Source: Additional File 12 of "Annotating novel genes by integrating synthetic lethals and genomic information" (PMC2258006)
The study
The authors use a statistical model to pick, from synthetic lethal screens in budding yeast, candidate genes that may act in migration of the mitotic spindle. They then film deletion strains and wild-type cells by time-lapse fluorescence microscopy to look at the spindle and at the spindle positioning protein Kar9.

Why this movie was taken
It is the wild-type reference for the spindle integrity and elongation assay, in which breaking and bending of anaphase spindles were scored. It shows a living wild-type budding yeast cell in anaphase expressing CFP-Tub1 (tubulin), which labels the spindle. The frames are a single greyscale panel with no printed labels, clock or scale bar. By the paper's methods, each frame is a maximum projection of 5 focal slices 0.4 µm apart; there are 10 frames at 10 s intervals. The pixel size is not given.

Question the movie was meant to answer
What do the shape, length and continuity of the anaphase spindle look like over time in a wild-type cell?

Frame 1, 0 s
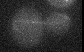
This dividing budding yeast cell appears to be in anaphase, with its spindle threaded through the neck so that each cell can receive one chromosome set. CFP-Tub1 joins the tubulin pool, so it marks polymerised microtubules above a haze, largely unassembled subunits, that outlines the large mother and smaller bud. A thin, nearly straight bundle runs from the mother's far cortex through the neck and continues, weaker and broader, into the bud. A separate tubulin-rich patch, about 20% above the bud's haze, lies against the bud's far cortex to one side of the spindle's axis. It could be astral microtubules or the bud-side pole.

In yeast, the nuclear envelope stays intact and spindle pole bodies embedded in it nucleate the microtubules. During anaphase, fewer than ten interpolar microtubules overlap at the midzone [PMC5192431], where crosslinkers such as Ase1 hold them and kinesin-5 motors slide them apart as they grow. Astral microtubules, acted on by Kar9 and dynein, align the spindle with the mother–bud axis.

The wild-type recording tests whether this thin bundle stays continuous and straight while under load, as a reference for breaking or bending in mutants. The bundle looks beaded, but at this low signal the gaps cannot be called breaks. Its brightest stretch, in the mother near the neck, may be overlapping microtubules or a pole, so spindle length remains uncertain.

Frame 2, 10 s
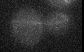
The spindle still bridges mother and bud through the neck, with no bending or collapse after 10 s. The bundle in the mother has become blurred rather than lost: it is broader than at 0 s, most of all mid-mother, but its total CFP-Tub1 above the haze has not fallen. That pattern fits microtubules moving partly out of focus. Depolymerisation should instead have reduced the total.

In the bud, tubulin can be followed as a faint band beyond mid-bud, where it curves toward the bright patch on the far cortex. This could be the bud half of the spindle ending at a pole, with astral microtubules continuing along the cortex, though the pole itself is not resolved.

The brightest tubulin in the mother lies slightly closer to the neck. Noise along a beaded bundle is a likelier cause than sliding of the whole spindle. In other budding yeast studies, anaphase spindles lengthen by about 1.1 µm per minute at first and about 0.4 µm per minute later [PMC5192431], so at most about 0.2 µm is expected here, too little to measure without clear poles.

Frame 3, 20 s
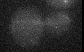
The spindle remains in place but is at its least sharp. CFP-Tub1 is now about a third dimmer than before in the middle of the mother, and the stretch near the neck is broader and lower. Even so, the bundle still stands above the free-tubulin haze along the whole mother, on the same path. Near the neck the lower peak is offset by the extra breadth, so lost focus explains it better than lost microtubules. The mid-mother dip could include some real loss, but one frame cannot show that. The other speckles in the mother's cytoplasm rearrange without any lasting pattern, so they are noise rather than microtubules growing or shrinking.

The signal through the neck holds its strength relative to the mother's bundle, which supports continuity there. The patch on one flank of the bud's far cortex is also unchanged, still about 20% above the bud's haze. Its persistence over three frames argues against noise; it could be the bud-side pole or astral microtubules meeting the cortex, where dynein would pull. The sharp dot in the bud stays exactly in place and is probably a camera artefact, not a pole.

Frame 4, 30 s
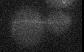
The spindle sharpens again: CFP-Tub1 marks a thin, nearly straight bundle from the mother's far cortex through the neck into the bud, on the same path as before. Its mid-mother stretch narrows and recovers its peak within 10 s. Because the bundle never disappeared, this is best read as microtubules returning to the shallow imaged depth. Yeast microtubules grow about 1.4 µm per minute on average [PMC6754230], or roughly 0.2 µm in 10 s, so regrowth along the whole mother would also be too slow.

The tubulin-rich patch on the bud's far cortex changes position in this interval. It leaves the flank it occupied from 0 to 20 s and now lies closer to the spindle's axis, roughly half a micrometre away in a typical cell, while the cell itself has barely drifted. Astral microtubules sweeping along the cortex, possibly under dynein, could do this, and so could a pivoting bud-side pole. The refocusing seen in the mother may also have brought different microtubules into view.

Reaching almost to the mother's far cortex fits a long, late-anaphase spindle, though astral microtubules could supply the outermost stretch. The bundle shows no clear kink or lasting gap, so the midzone overlap is probably holding. Neither pole is resolved, so elongation cannot be measured.

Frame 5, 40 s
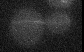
The spindle is holding together in the mother: CFP-Tub1 now marks a smoother, more continuous bundle from mid-mother to the neck, with a fainter extension to the far cortex. This weakens any reading of the earlier beads as breaks. The bundle angles slightly as it enters the neck, much as at 30 s, so this is not new buckling. The narrow neck may simply constrain a spindle whose poles are not perfectly aligned.

The stretch in the mother beside the neck is again the brightest, as it has been in every frame. A midzone overlap would contain more microtubules and fits this position, but better focus there would look similar.

In the bud, the spindle half is a broad, diffuse band rather than a line, yet it still stands above the haze beside it. With the mother half so clear and the neck signal unchanged, tilt out of focus is more likely than breakage. The patch at the bud's far cortex keeps its new position near the spindle's axis, so its move at 30 s was not a one-frame flicker. Elongation remains unmeasured.

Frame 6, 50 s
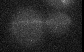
The spindle still links mother and bud after another 10 s: CFP-Tub1 follows the same nearly straight path from the mother's far cortex to the neck, and is now also enriched just inside the bud. This supports the 40 s view that the bud half had tilted or blurred rather than broken. It is least distinct at mid-bud, while the patch at the bud's far cortex persists near the spindle's axis.

The bundle looks beaded again, with most beads in new places, so they are probably noise on a few microtubules rather than real gaps. The slight angle between the mother half and the neck remains. The outermost mother stretch now sits a little to one side of the inner stretch, so the mother half has a very shallow curve, far too slight to score as bending.

Tubulin remains strongest in the mother beside the neck. If the poles lie near the two far cortices, that is close to the spindle's middle, because the mother is larger, so it fits a midzone overlap. Without resolved poles, elongation remains unmeasured.

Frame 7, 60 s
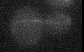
The spindle still spans the neck, and its bud half is now a little easier to follow: a faint CFP-Tub1 streak runs from the neck to about mid-bud. This strengthens the case for one continuous bundle whose bud portion comes and goes with focus and noise. Better visibility is not elongation, since a spindle should lengthen by at most about 0.2 µm in 10 s.

The inner mother half lies to one side of its 50 s path by about a fiftieth of the mother's width, roughly 0.1 µm, which is more than cell drift or measurement noise would give. The slope into the neck is therefore steeper than at 50 s. The spindle may be pivoting gently at the neck as astral microtubules pull or push on its poles. It is too slight to score as bending.

The patch at the bud's far cortex is now strongest at the end of the spindle's axis, where a bud-side pole or its astral microtubules would be expected. Tubulin near the mother's far cortex is more diffuse but not lost, so nothing suggests shortening at that end. The patch beside the neck persists, still fitting a midzone overlap.

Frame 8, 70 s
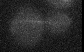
The spindle still connects mother and bud. A row of faint CFP-Tub1 spots carries the mother's line through the neck into the near bud. The individual spots are close to the noise, but the neck as a whole is brighter than the mother's free-tubulin haze, which cytoplasm in so narrow a passage should not be. Microtubules therefore probably cross it, as in the earlier frames.

The extra slope seen at 60 s has largely gone, and the inner mother half is back near its 50 s path. The small pivot at the neck therefore reversed within 10 s, which is opposite to a progressive buckle.

The patch at the bud's far cortex, present since the start and near the spindle's axis from 30 to 60 s, has faded most of the way into the haze. Astral microtubules may have shrunk or left the cortex, or the structure may have moved out of focus; tubulin alone cannot separate these.

The brightest tubulin in the mother lies slightly closer to the neck, but the shift is within the frame-to-frame scatter of a beaded bundle and need not mean midzone sliding. The bud half is a broad band without a clear end, so elongation remains unmeasured.

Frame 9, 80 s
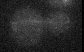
The spindle still runs across the mother to the neck, and its outer stretch is sharper than at 60 and 70 s: CFP-Tub1 marks a narrow line back to the mother's far cortex. Tubulin was above the haze there all along, only more diffuse, so this is better focus rather than regrowth or elongation.

The outer stretch dips slightly away from the line of the inner spindle, on the same side as at 50 s. An astral microtubule leaving the pole at an angle could do this, as could a shallow curve of the spindle. The dip is too slight to call bending.

Tubulin enrichment is spread back toward mid-mother, which supports reading the 70 s shift as scatter rather than midzone sliding. The neck signal has blurred into a weak band but keeps its strength relative to the mother's bundle. Only a faint arc remains at the bud's far cortex, so the fading of that patch at 70 s has lasted. Without a resolved bud pole, spindle length remains unmeasured.

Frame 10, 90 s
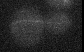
The spindle ends the recording still extended through both cells, and its bud half is now a sharper line than before. CFP-Tub1 traces a thin, slightly wavy streak from just inside the bud to beyond mid-bud, with speckles continuing toward the far cortex. It is narrower rather than stronger, which supports changing focus, not breakage, in the earlier frames.

A short dim spot lies in the neck, but it is not a new gap. The neck was about as dim there at 60 and 70 s, and the neck as a whole still carries about 60% of the brightness of the mother's bundle, only slightly less than before. Late-mitotic disassembly can begin at the midzone, but nothing here shows it: the two halves still line up and neither has recoiled or shrunk.

The outer mother stretch again lies to one side of the inner stretch, giving a shallow curve of only about 0.1–0.2 µm; an angled astral microtubule or a gently curved spindle fits better than noise. The whole tubulin path spans about 1.9 mother widths, roughly 7–9 µm for a typical mother, consistent with late anaphase but possibly including astral microtubules. Over 90 s this wild-type spindle shows no sustained bending or collapse, while elongation remains unmeasured.

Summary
During anaphase, budding yeast separates its chromosomes with a thin interpolar microtubule bundle inside an intact nucleus. Known work shows that crosslinkers hold the midzone overlap, kinesin-5 motors slide it apart, and astral microtubules keep the spindle aligned through the neck. Here, CFP-Tub1 marks a nearly straight bundle that runs from the mother's far cortex through the neck into the bud and stays detectable in every frame. At 10 and 20 s it blurs, broadening while its total signal near the neck is kept, then sharpens at 30 s on the same path, as expected for a change of focus rather than disassembly and regrowth. The inner mother half tilts by about 0.1 µm at 60 s and returns by 70 s. A shallow curve of the mother half is detectable from 50 s. A tubulin-rich patch at the bud's far cortex lies on one flank from 0 to 20 s, near the spindle's axis from 30 to 60 s, and is mostly gone from 70 s. No collapse or sustained buckling occurs. The free-tubulin haze falls by about a third, most likely by bleaching, but the bundle beside the neck keeps its peak height above it.

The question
The movie answers shape and continuity, but not elongation. The wild-type spindle is thin, nearly straight and threaded through the neck. Its bends stay within about 0.1–0.2 µm, and its beads mostly change between frames as noise would. The neck keeps about 62–69% of the brightness of the mother's bundle throughout, and stays above the mother's haze, so there is no evidence of a break, including at 90 s. By contrast, in the study's she1Δ recording the mother half kinks beside the neck and swings through a large angle from about 40 s. The whole wild-type tubulin path spans about 1.9 mother widths, roughly 7–9 µm for a typical mother, and may include astral microtubules. Published late-phase elongation of about 0.4 µm per minute [PMC5192431] would add only about 0.5 µm in 90 s. With neither pole resolved and no scale, that cannot be measured.

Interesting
1. The bud's cortical patch moves toward the spindle's axis between 20 and 30 s and fades at 70 s. Astral microtubules sweeping along the cortex and then detaching or shrinking could do this, as could focus changes; confidence in the change is moderate, in the cause low. Spc42 with a plus-end marker such as Bik1, compared with dynein mutants, would test it.

2. Tubulin is strongest in the mother beside the neck in every frame, close to the middle of the whole path. This could be a midzone overlap, or better focus there; confidence is moderate. Ase1 and Spc42 labels would place the overlap relative to both poles.

3. The mother half slopes more steeply into the neck at 60 s, then recovers, and its outer stretch lies slightly to one side at 50, 80 and 90 s. A spindle pivoting gently at the neck under astral forces, or an angled astral microtubule, could explain this; confidence is low to moderate. Marking the poles in dynein or Kar9 mutants would test whether cortical forces cause it.

